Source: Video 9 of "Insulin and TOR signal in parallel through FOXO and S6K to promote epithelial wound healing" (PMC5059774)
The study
The authors use a laser to destroy one or a few cells in the epidermis of living, anaesthetised third-instar Drosophila larvae, film the wounds, and test what insulin and TOR signalling do in healing.

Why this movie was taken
It compares two genotypes side by side. In both, epidermal cells express a dominant-negative insulin receptor (InR-DN), which lowers insulin signalling, and mCD8-GFP (green), a membrane marker, under A58-Gal4. Panel A: InR-DN with normal foxo gene dose. Panel B: InR-DN in larvae lacking one of the two copies of foxo, which encodes a transcription factor controlled by insulin signalling. There is no panel without InR-DN. Each frame is a confocal projection of 57 planes 0.28 µm apart. Each panel has its own printed clock: both start at -5 min, before wounding; A ends at 200 min, B at 206 min. The caption gives scale bars of 20 µm; the bar printed in panel B appears to read 17 µm.

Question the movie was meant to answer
Does removing one copy of foxo make any difference to how a wound behaves over time in epidermis with reduced insulin receptor signalling?

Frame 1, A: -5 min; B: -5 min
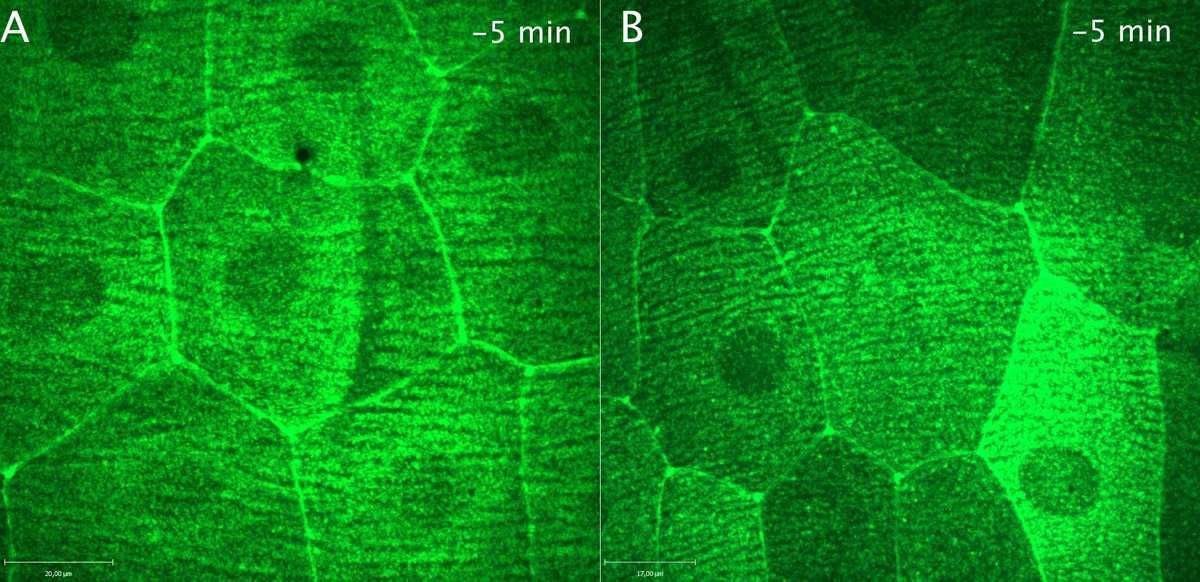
The larval epidermis is a single layer of large, flat, polyploid cells beneath the cuticle. These cells no longer divide, so a gap has to be closed by survivors changing shape and moving. In wounds of this kind, neighbours typically assemble an actomyosin cable along the wound edge and extend protrusions into the gap.

Insulin receptor signalling normally acts through PI3K and Akt to phosphorylate Foxo and hold it out of the nucleus. InR-DN should weaken that restraint and leave Foxo more active. Halving the foxo dose in B therefore tests whether excess Foxo activity accounts for any healing defect. Without a normal-signalling panel, the movie can compare only these two genotypes.

Five minutes before wounding, both epidermises are intact: mCD8-GFP outlines continuous cell contacts that meet at bright vertices, and nuclei appear as oval areas of weak signal. Fine striations across the cells probably reflect folds of the surface membrane. So reduced insulin signalling has not visibly disrupted the resting sheet in either genotype. One cell in B carries far more mCD8-GFP than its neighbours, probably through stronger A58-Gal4 output, so its InR-DN level may differ too. Marker brightness therefore cannot be read as signalling activity.

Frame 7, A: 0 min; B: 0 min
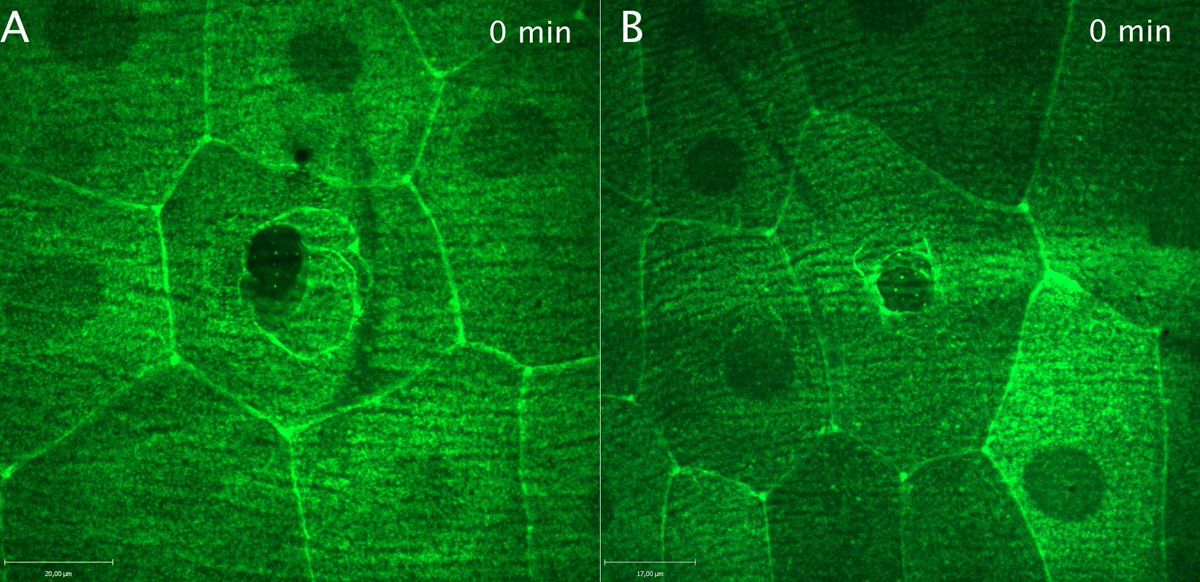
The laser has ruptured one epidermal cell in each genotype, but the sheet has not yet opened. In both, the lesion lies inside the target cell, around its nucleus. mCD8-GFP is lost from a patch roughly 10 µm across, edged by bright curved membrane that is probably torn and folded back, or pushed aside by a laser-induced bubble. The regular points inside the patch probably mark laser hits.

The target cells' borders with their neighbours remain continuous and their vertices have barely moved. The neighbours therefore have not recoiled or begun to close anything; the true gap should appear as the dying cell loses its attachments. Damage signals such as calcium entry probably start now, but this marker cannot report them.

The membrane disturbance is wider in A (about 25 µm) than in B (about 15 µm). This probably reflects how the laser hit rather than foxo dose, so closure should be judged against each wound's own maximum size. B is dimmer overall, so its fading in the target cell is weak evidence of leakage.

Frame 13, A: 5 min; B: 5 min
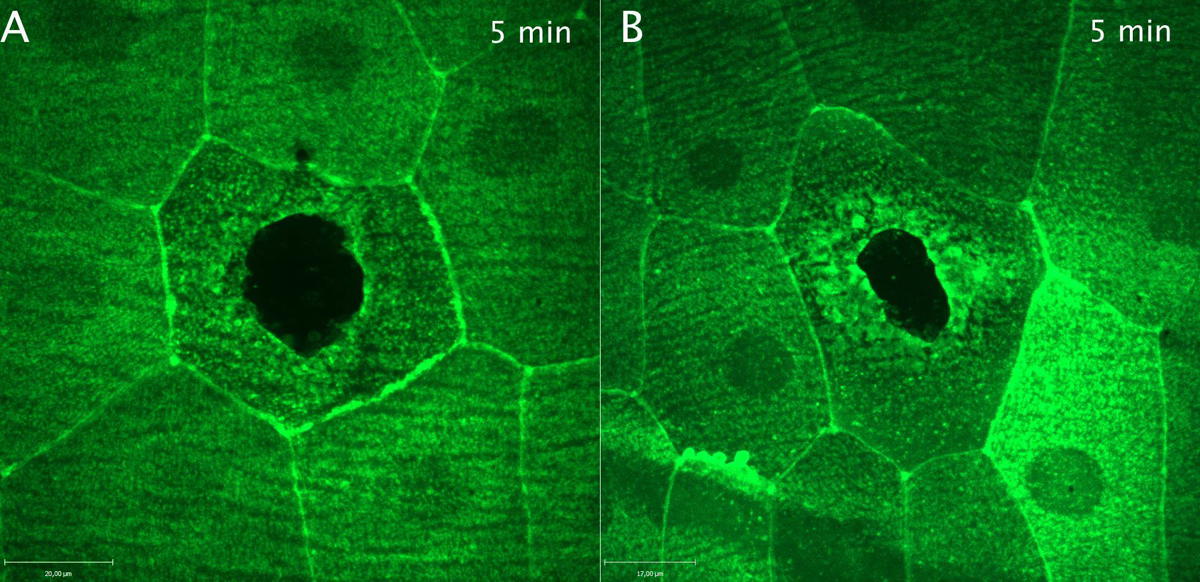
The wounded cells are now coming apart from the inside, while their neighbours still hold the frame. In both genotypes a hole free of mCD8-GFP has opened within the target cell, about 22 by 26 µm in A and 12 by 22 µm in B. It roughly fills the area the disturbed membrane outlined at 0 min, so that membrane was marking the area about to be lost. This also corrects my expectation that the gap would appear by detachment: the cell's borders are still continuous and its vertices nearly still.

The remaining membrane has turned granular, with coarse clumps around the hole in B, probably as it breaks into vesicles. Parts of the outer border have brightened and thickened in A, perhaps from neighbours gathering membrane there or from dying-cell membrane collapsing against them.

Away from the wound in B, a dim band crosses several cells beside a border with bleb-like beads; tissue folding out of the imaged depth or collateral damage could explain it. Neither genotype shows closure yet. The hole is smaller in B, following its smaller laser lesion, but the whole target cell appears to be dying, and its outline encloses about the same area in both (2,100 µm² in A, 2,200 µm² in B). The neighbours therefore face gaps of similar size.

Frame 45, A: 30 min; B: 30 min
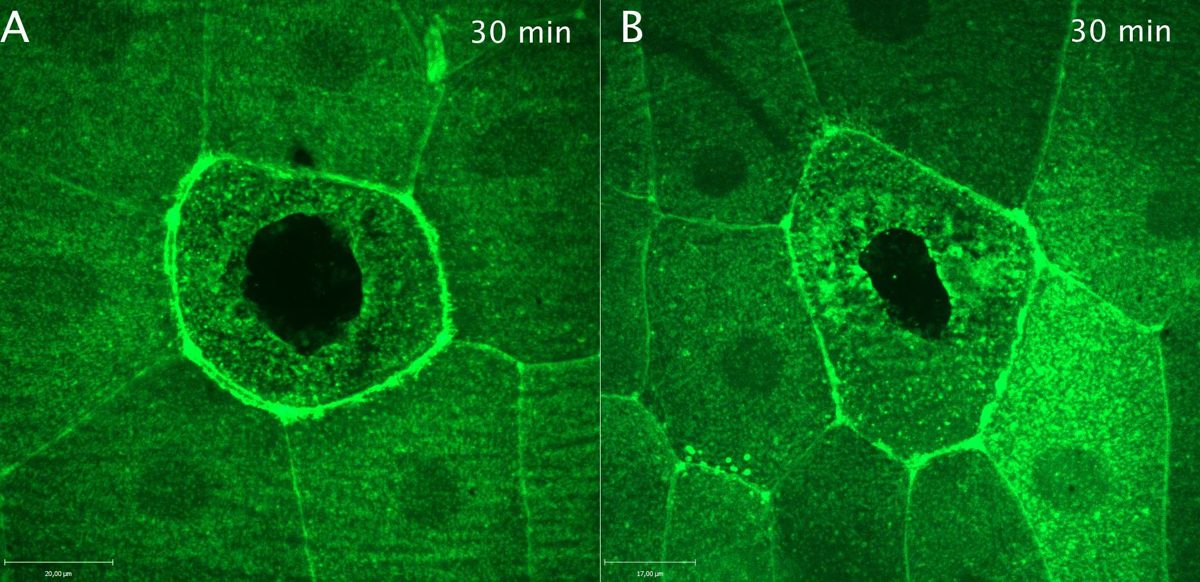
The neighbours have begun to close in around the dying cell in both genotypes. mCD8-GFP has built up along the outer border, which has become straighter or smoother, and most of its vertices have moved inward by about 2–4 µm. This suggests edge tension, probably from an actomyosin cable, though this marker shows membrane rather than myosin. Laser-wounded larval epidermis is known to form a continuous cable, whose assembly Foxo suppresses (PMC6352908), so excess Foxo would be expected to weaken this step. A's rim is thick, rounded and double in places, perhaps neighbour membrane separating from the dying cell's. B's rim thickens patchily.

The inner hole is essentially unchanged in both, so the neighbours' rim is the advancing front, while the hole lies in dead-cell remnants, perhaps stuck to the cuticle.

In B, the distant dim band has cleared to show intact cells, favouring transient folding. Near A's wound, a bright body about 10 µm long has travelled across a neighbour, possibly a blood cell carrying engulfed GFP.

Reduced insulin signalling has not blocked initiation. Since 5 min the enclosed area has fallen by about 13% in each wound, so there is no foxo-dose difference yet.

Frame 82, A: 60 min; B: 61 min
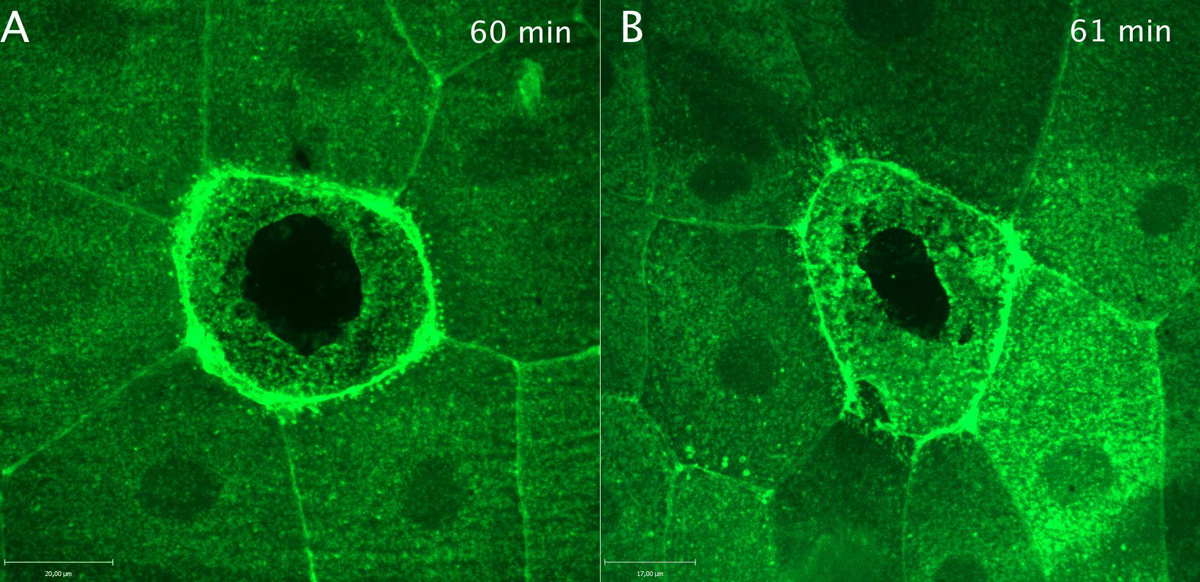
The neighbours keep drawing in around both dying cells, and the front now moves slightly faster in B. From 30 to about 60 min the rim's span falls from roughly 52 by 48 to 48 by 43 µm in A, and from 46 by 61 to 40 by 52 µm in B. The enclosed area drops by just under a fifth in A and about a quarter in B, from nearly equal starting areas. That is the direction expected if excess Foxo slows closure, but a gap this small between two differently shaped wounds cannot establish it. More distant vertices barely move, so the nearest neighbours are probably stretching rather than the whole sheet sliding.

A's rim has thickened and grown outward-pointing membrane fringes; in B these gather mainly at vertices. They are probably folds or strands trailing behind the front. Late in the interval, a dark pocket opens inside B's rim at one corner, either remnants tearing free or a lobe of the dim neighbour pushing in. The central holes stay fixed, consistent with inert remnants.

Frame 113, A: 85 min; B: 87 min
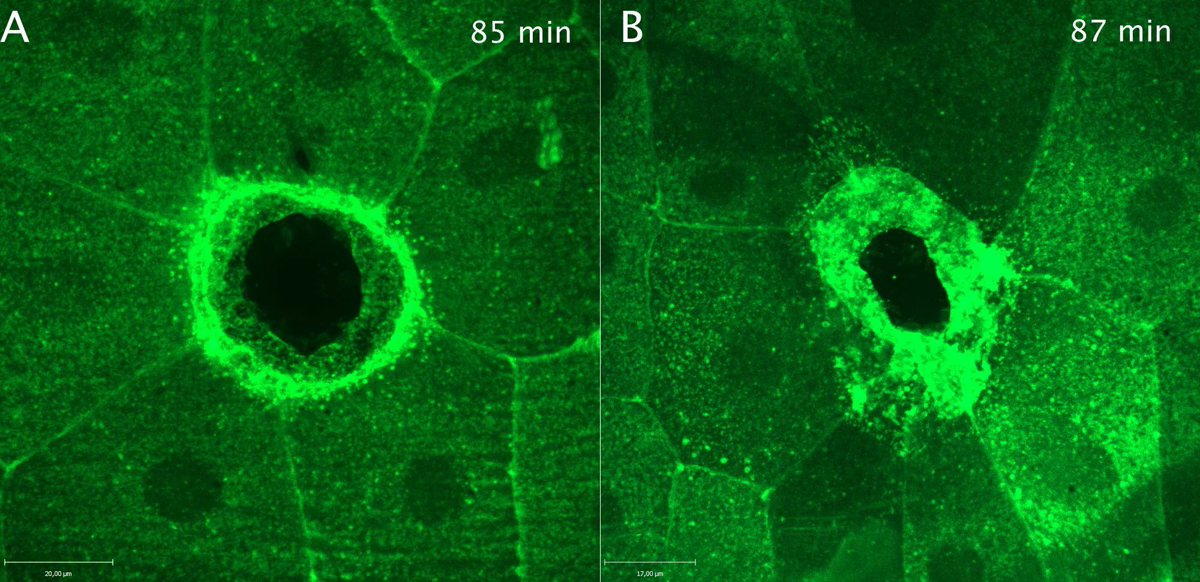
The two wounds now behave differently: A keeps closing behind an intact rim, while B's rim has broken up. In A, neighbours have drawn the rounded rim in to about 42 by 40 µm, roughly a fifth less area than at 60 min. It has also widened into a granular band, probably as membrane folds pile up.

In B, the dark pocket widened and a second opened, which favours remnants tearing free. At about 66–72 min the smooth rim broke up as the remnants became bright and clumped around the hole. The pockets then largely filled with mCD8-GFP, and by 77 min a faint lobe had entered one end of the hole. Neighbours are probably spreading past or beneath the debris, though shifting remnants could look similar.

B's rim can therefore no longer mark its front. Its advance fits a benefit of lower foxo dose, but rim loss alone doesn't prove closure, and this remains one wound per genotype.

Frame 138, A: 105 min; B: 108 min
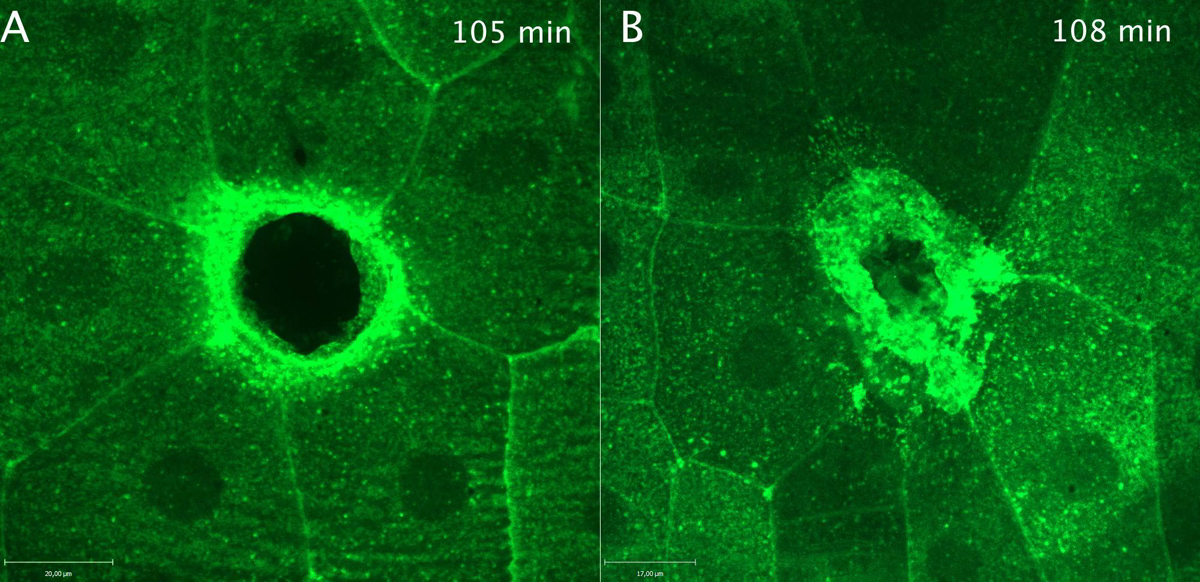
Living epidermis has probably now covered most of B's wound, while A's neighbours have only reached the edge of the original hole. In B, the bright debris keeps nearly the same outline while its hole, still mostly dark at 97 min, gains dim mCD8-GFP along its edges by 103 min and is mottled almost throughout by 108 min. A hole that fills within about ten minutes while its frame stays still fits thin neighbours spreading beneath or behind inert remnants, rather than the debris contracting. No new cell-cell border is visible to confirm a seal.

In A, the rim's inner edge draws in from roughly 36 by 33 to 28 by 27 µm, covering or compressing the granular remnants until only a crescent remains on one side. The hole itself barely changes. The rim keeps widening, probably as membrane accumulates behind the front. Farther out, the outer borders of A's wound-edge cells become brighter and thicker and start to creep toward the wound, by about 1 µm so far, so the pull may already cross the whole first row.

Reduced foxo dose still accompanies faster coverage. B's hole had less than half the area of A's, but the two dead cells' outlines were nearly equal.

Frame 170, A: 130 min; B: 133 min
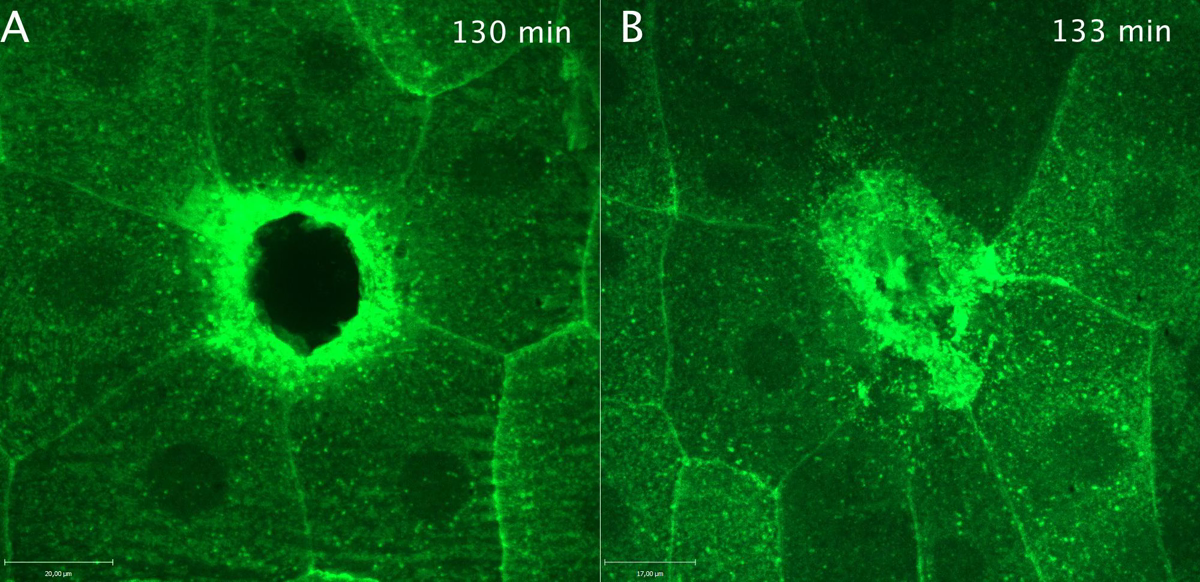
The neighbours in A have now closed over the last granular remnants and are only starting to cross the hole, while in B the wound area is almost entirely covered. In A, the crescent of remnants fills with dense mCD8-GFP by about 120 min. The hole then loses about a fifth of its dark area, mostly after 120 min, and by 125–130 min its edge is ragged, with small dim lobes entering at opposite ends. These are probably the first thin protrusions, though loosened debris could look similar.

A's first-row cells are also being drawn in from behind. Their outer borders, now bright and thick, move about 2 µm toward the wound, and another such border enters view, while the cells' nuclei and the hole hardly move. That differential motion suggests tension across these cells, or second-row cells advancing, rather than a shift of the whole body wall.

In B, mCD8-GFP fills most of the remaining dark hole by about 118 min, leaving a few dark flecks, and the debris then dims and turns more granular. On one side, neighbouring nuclei and a vertex shift about 1–2 µm toward debris that stays still, which supports living cells sliding past inert remnants. No new junction confirms a seal.

The genotype difference has therefore persisted, in one wound each.

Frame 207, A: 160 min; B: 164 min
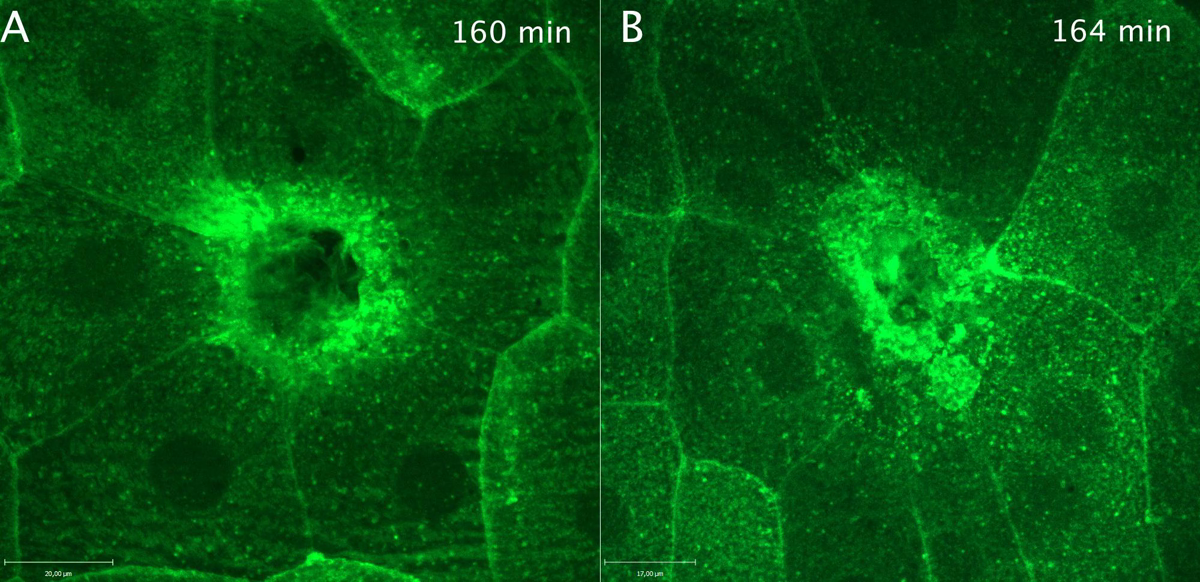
Living neighbours in A are now spreading thin sheets across the hole, repeating what B did about 40 minutes earlier. From 135 min dim, lobed mCD8-GFP extends from one side. It covers about half the hole by 140–145 min and over two-thirds by 150 min; by 160 min streaky folds leave only scattered dark pockets near the opposite edge, where thin wisps have also appeared. The hole's outline barely shrinks, while its granular rim dims and loosens. This supports reading the earlier lobes as protrusions and suggests lamellar crawling beneath fixed debris rather than purse-string constriction, though actin is unlabelled.

A's outer borders move another 2–3 µm inward while nearby nuclei barely move, so pull probably reaches across the first row. Meanwhile two borders radiating from A's wound fade.

B's debris persists, but its neighbours change too. From about 149 min the borders separating the initially brightest cell from two dimmer cells beside it lose definition next to the wound while staying sharp farther away. Losing borders from the wound outward suggests these neighbours are starting to fuse, as is known around larval wounds (PMC6352908), although membrane turnover or focus could also hide them. One adjacent three-cell junction sharpens, so the fading is not general.

A's delayed coverage shows that low-insulin epidermis with normal foxo dose can still cross a gap. The difference here is therefore in timing.

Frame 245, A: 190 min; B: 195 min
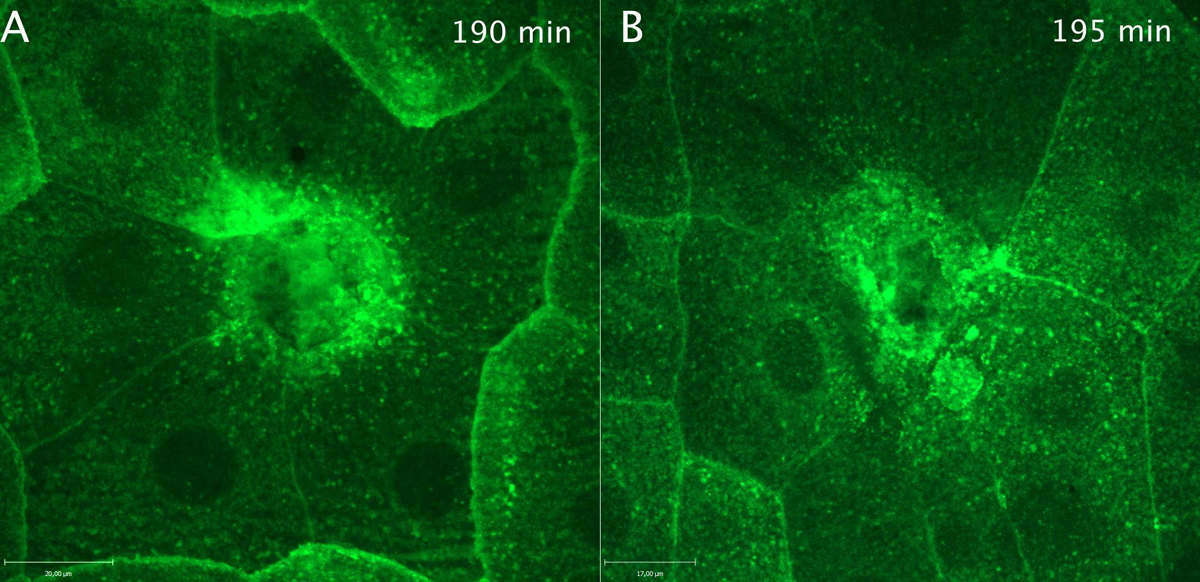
The neighbours in A have now covered nearly all of the hole. The dark pockets along its far edge shrink steadily and are almost gone by 185 min, leaving mottled mCD8-GFP throughout. Because the granular outline stays roughly in place as the interior fills, this continues to favour thin sheets crawling past remnants. A few ring-like bodies appear in the rim, probably membrane vesicles. Where two neighbour borders converge, one cell's bright, wedge-shaped tip gains a sharper edge, perhaps an emerging contact, though no junction crosses the wound.

A's outer borders converge from several sides by a further 1.5–3 µm, while most nuclei shift only 1–2 µm. The two radiating borders that were fading are now hardly visible while the outer borders stay bright, as if several first-row cells now pull as one fused unit.

In B, the borders between the brightest cell and its two dim neighbours keep receding from the wound, and the dim cells gain granular signal there, which also fits fusion. A round clump of debris stands apart at one end; in the same study's two-colour wound movie, neighbours engulf such remnants. B's interior dims, with a dark patch, but the patch stays about as bright as intact neighbours and well above the open hole, so thinning debris is likelier than reopening. A reached B's level of coverage roughly 45–55 minutes later.

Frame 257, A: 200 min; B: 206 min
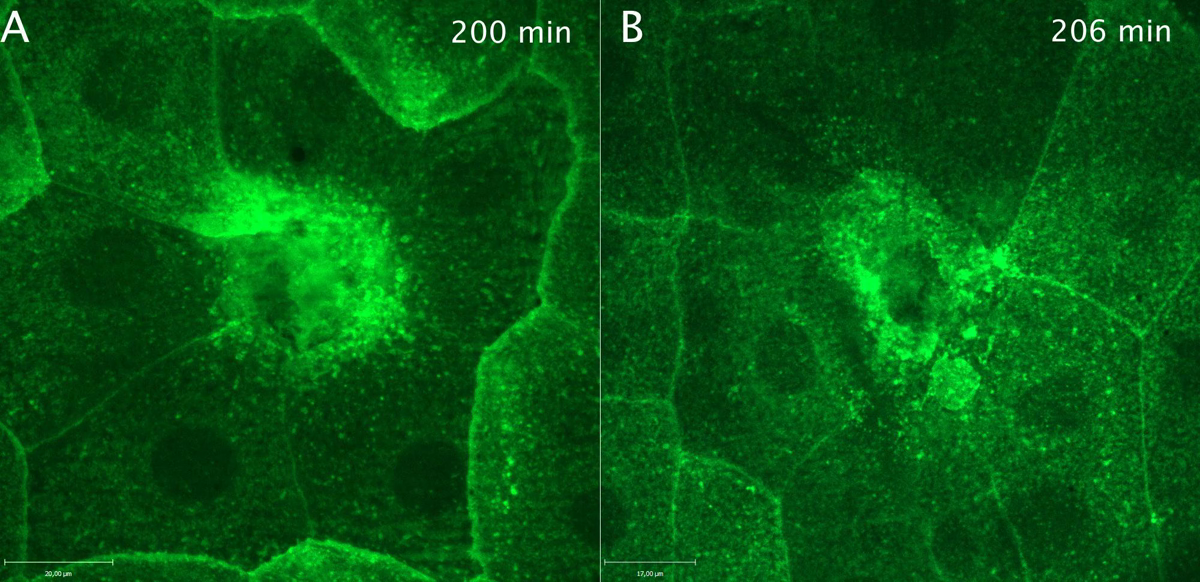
Neither epidermis changes much in the last ten minutes. In A, the neighbours keep dense, mottled mCD8-GFP across the former hole, and the rim granules crowd together and brighten. Its outer borders and three-cell vertices creep inward by no more than about 1 µm, continuing the earlier convergence more slowly, so tension probably outlasts coverage. No new junction crosses the wound, so A is covered but not demonstrably sealed.

In B, the debris stays put, while the dim patch inside it persists and looks somewhat larger. It still holds about as much signal as the intact epidermis beside it, far more than the open hole did, which fits thin epidermis seen as debris fades better than reopening. The borders between the once-brightest cell and its two dim neighbours survive mainly far from the wound, consistent with continued fusion.

Overall, both low-insulin epidermises begin closing alike, and the one with a single foxo copy reaches coverage about 45–55 minutes sooner. That fits excess Foxo activity slowing closure. However, this is one wound each; B's central hole was smaller although its dead cell was not; and without a normal-signalling panel the movie cannot show whether B's speed is fully restored.

